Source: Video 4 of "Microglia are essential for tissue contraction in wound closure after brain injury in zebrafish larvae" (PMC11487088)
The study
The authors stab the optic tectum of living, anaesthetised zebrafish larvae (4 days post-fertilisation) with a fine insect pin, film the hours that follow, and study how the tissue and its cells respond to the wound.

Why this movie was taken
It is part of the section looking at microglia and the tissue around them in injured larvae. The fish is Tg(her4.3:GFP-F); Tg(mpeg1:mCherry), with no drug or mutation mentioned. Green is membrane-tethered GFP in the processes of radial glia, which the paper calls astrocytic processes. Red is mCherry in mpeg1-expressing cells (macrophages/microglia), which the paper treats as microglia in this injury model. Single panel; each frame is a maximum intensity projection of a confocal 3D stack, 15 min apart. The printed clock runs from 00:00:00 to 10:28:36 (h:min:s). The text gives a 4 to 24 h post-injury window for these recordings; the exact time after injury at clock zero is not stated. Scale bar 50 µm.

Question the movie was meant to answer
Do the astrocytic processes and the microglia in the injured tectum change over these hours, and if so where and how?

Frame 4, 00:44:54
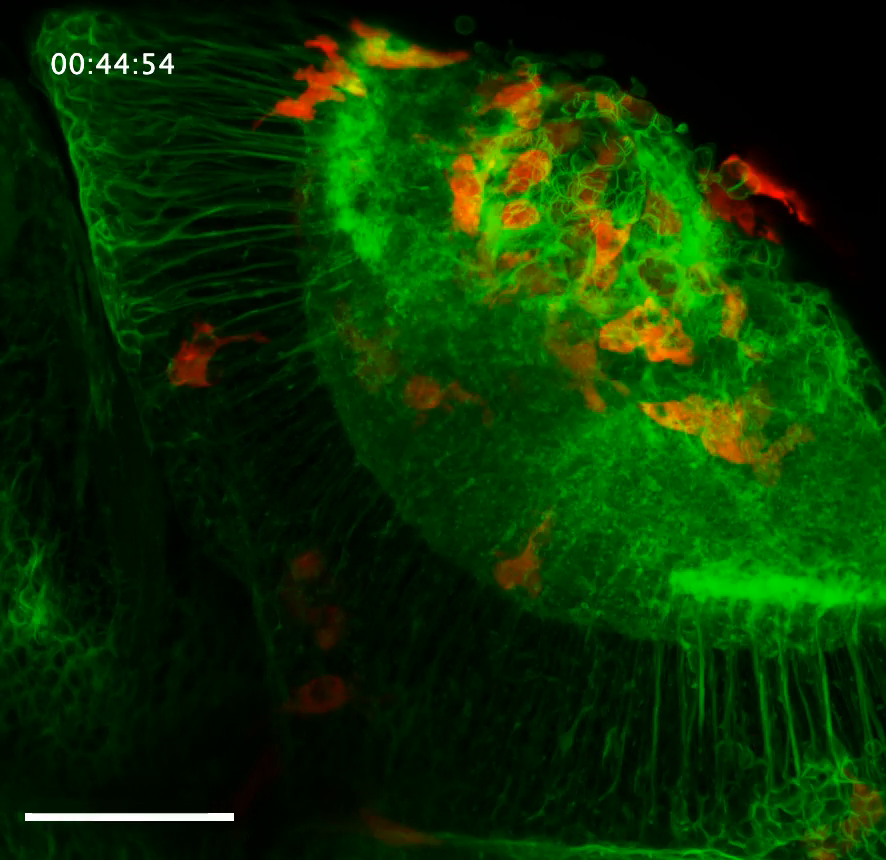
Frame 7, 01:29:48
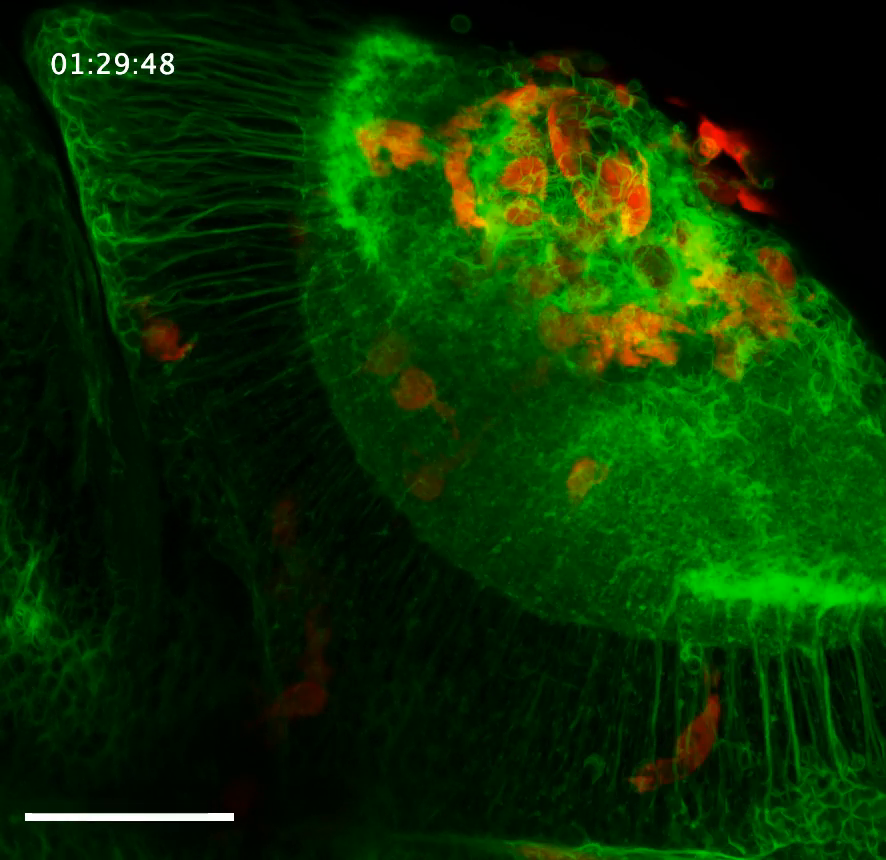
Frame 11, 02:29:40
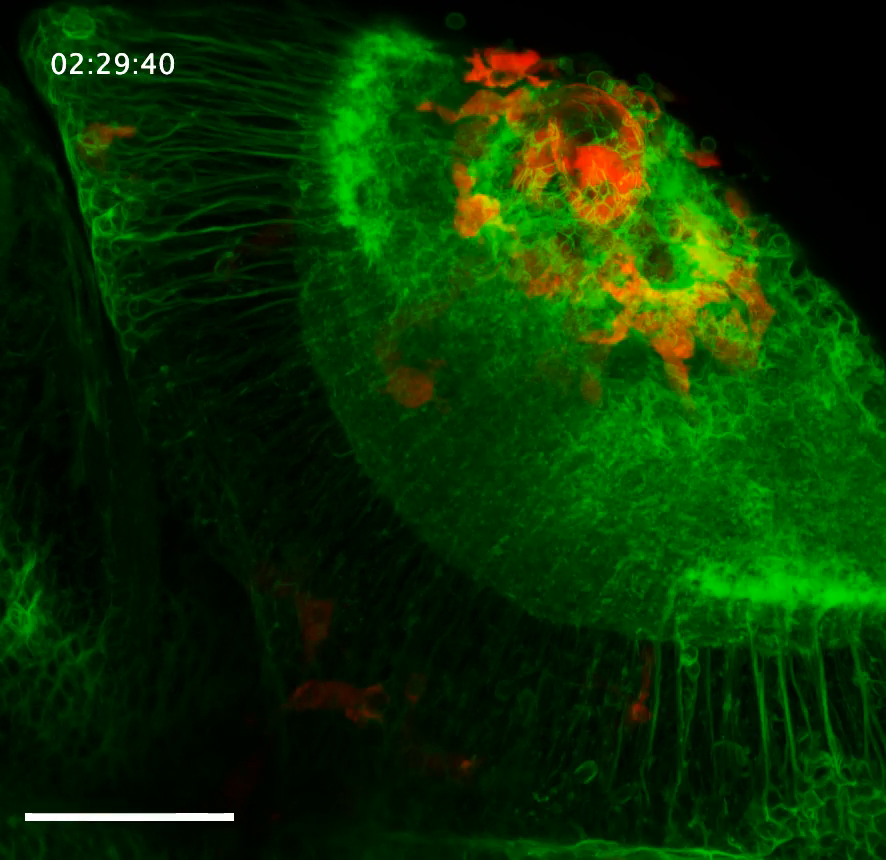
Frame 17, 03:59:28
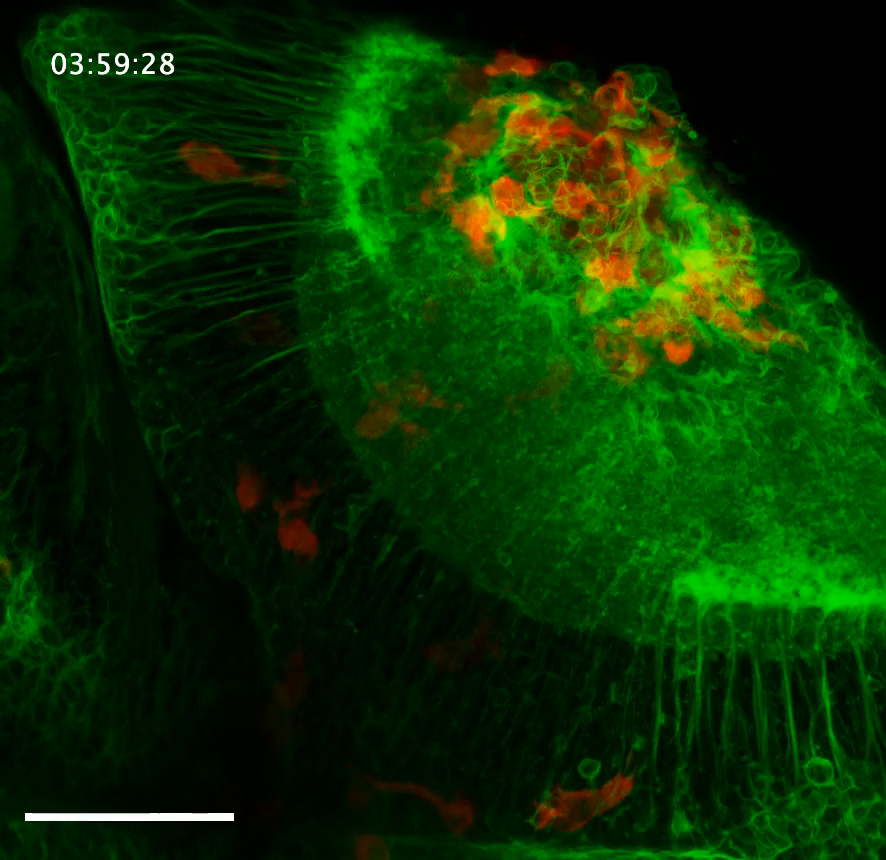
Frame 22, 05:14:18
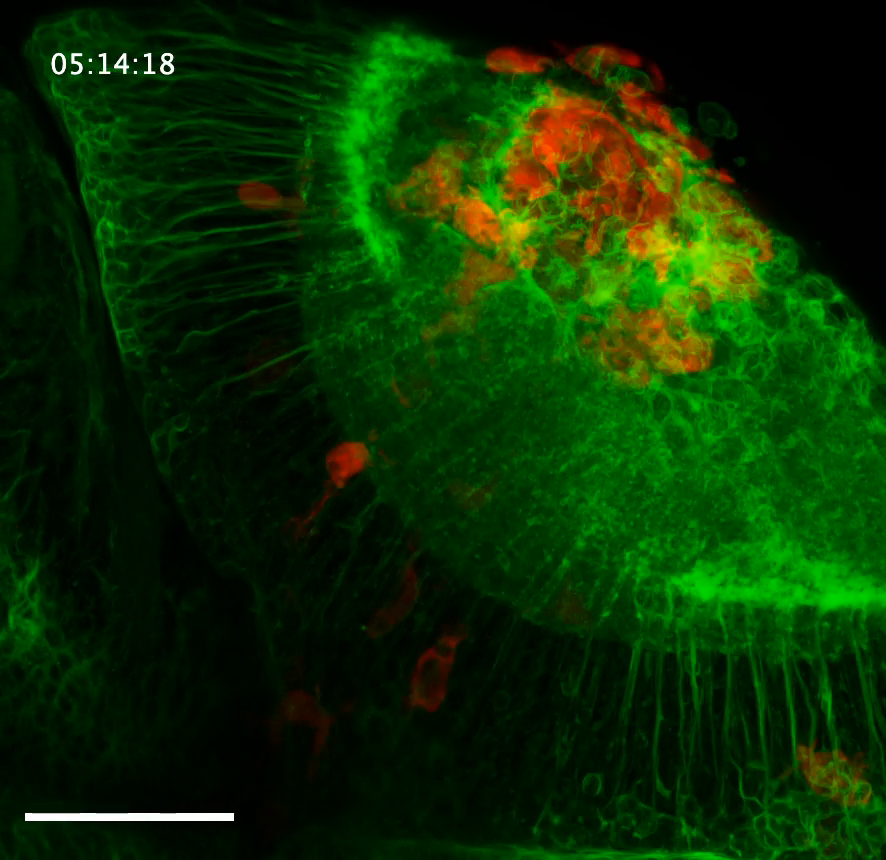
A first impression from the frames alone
Tens-of-µm mCherry-positive enclosure forms around a nest of glial loops, then is gone within 15 min. Seen: a broad mCherry-positive mass (frame 10) condenses to a very bright body (11, 13), becomes a thick smooth arch around GFP-lined loops (14, 15) and a rounded sac (16). By frame 17 the rim is gone and smaller bodies lie among exposed loops. Known: phagocytes normally engulf pieces at or below cell size; fusion and collective encapsulation are known for macrophages facing large targets. Inference: this may be one hugely spread phagocyte, a fused giant cell or several tightly apposed microglia. The abrupt breakdown looks like failed engulfment. The background does not describe it.

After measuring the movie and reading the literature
Immune cells briefly outline a wound pocket
In one injured fish larva brain, brain immune cells come to outline a smooth egg-shaped region about 22 by 35 micrometres just under the wound surface, first as separate pieces and then as a nearly complete coat, and the outline is lost between two frames 15 minutes apart.

The event is there in the pixels, once, in one fish. What cannot be tested comes first: without z planes, nuclear label and faster frames, neither a closed shell, nor the number of cells, nor the cause of its loss can be shown.

From about clock 01:15 (frame 6) curved red pieces follow a smooth egg-shaped outline about 22 x 35 um just under the tectal surface, earlier than the first reader said. A fixed ellipse beats all 14 random placements in 11 of 11 frames 6-16, narrowly in two, and in 0 of 5 frames before. Red then covers 81-98% of it in frames 10-16, with the bright body, arch and sac described. In frame 17 the score falls from 44.4 to 18.1, within the control range, while 80% of the area is still red. So the outline is lost, not the cells. Three later frames (22-24) again narrowly exceed control. Saturation, drift, repeated frames and dimming do not explain the change. Against a rigid outline, a free-size fit gives changing shapes and finds comparable ellipses elsewhere.

Are several cells involved? In frames 6 and 8 the upper and lower bodies are unconnected down to near-background red. A maximum projection cannot hide a detectable link, so two separate bodies did lie on the outline then. In the other 9 of 11 frames they are linked, and touching, overlap, fusion or one cell cannot be told apart. A rough volume estimate makes one ordinary cell unlikely. I favour two or more cells spreading around one mass or fluid pocket (45%); a projected ring of unrelated cells remains the main rival (25%).

Green-edged blebs increase outside the tectum above the site from frame 16 (505 pixels; 1572 in frame 19; 0-201 before), without a matching jump in nearby strips, though the far strip reaches similar counts at other times. Opening or herniation of the pocket is a guess from timing, and failed engulfment is untested.

It is not seen in Video 2, the one comparable movie (0 of 1); the other four opened cannot test it. The parts of the source paper read, and Figs 3, 5 and S6, report accumulation and glial signal, not a shell. The nearest opened paper shows macrophage fusion at sutures in zebrafish; tectal microglia normally take one dying neuron at a time. What is left as new is a short-lived coat in a brain wound without an implant, with the main earlier paper on this injury unread.

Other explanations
1. Unrelated microglia at different depths projecting as a ring: about 25%. For: crowded site, maximum projection, free fit finds nearly as good ellipses elsewhere, no z planes. Against: 11 of 11 successive frames above all 14 random placements, striations following the curve.
2. Microglia lining the wall of the pin wound or a cavity, rather than wrapping a mass: about 15%. For: dark dome in both channels in frames 6, 8, 11; site at the injury mouth. Not separable without z planes.
3. One hugely spread phagocyte: about 10%. For: linked red in 9 of 11 frames, bright arch in 14-15. Against: two unconnected bodies in frames 6 and 8, volume estimate.
4. Fused giant cell: about 5%. For: continuous cover in frames 10-16; zebrafish macrophage fusion exists (PMC6899018). Against: nuclei unmarked, cover lost within about 1.75 h.
"Failed engulfment" is untested: no cup closure or release can be seen at 15 min.

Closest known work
Nearest opened: PMC6899018 (passages): macrophages fuse into multinucleate giant cells by sutures in zebrafish, with encapsulation of the implant. Same: macrophages at an oversized target. Differs: foreign material, nuclear label, cells present at 28 days, not brain; none found in pull-through wounds. Left as new: a transient coat of about 2.5 h, with no implant, in a brain wound.
PMC9674339 (opened by passages): microglia engulf one apoptotic neuron at a time; cell-sized target.
Openings only: PMC4675895, PMC5124743 and PMC5821457, PMC6426713 and PMC7225086.
PMC6526721 (Herzog 2019, same injury model): not available, so the closest prior work on this wound is unchecked.
PMC11487088 (source): accumulation only in the parts read.

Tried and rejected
Free-size ellipse fit: weak discrimination and varying shape, replaced by a fixed template. Unregistered count of outside green replaced by a registered one with control strips. My earlier gap measure sampled only the central column; a connectivity test replaced it and showed separation in 2 frames only, so "at least two cells" was narrowed and lowered. My earlier statement that only frame 22 exceeds control after the loss was wrong: frames 22, 23 and 24 do, narrowly. Neighbour sizing merged cells in some frames (up to 499 um2). Entry of the bright surface cell of frames 8-9 into the core is untestable at 15 min. Eight searches found no transient multi-microglia shell.

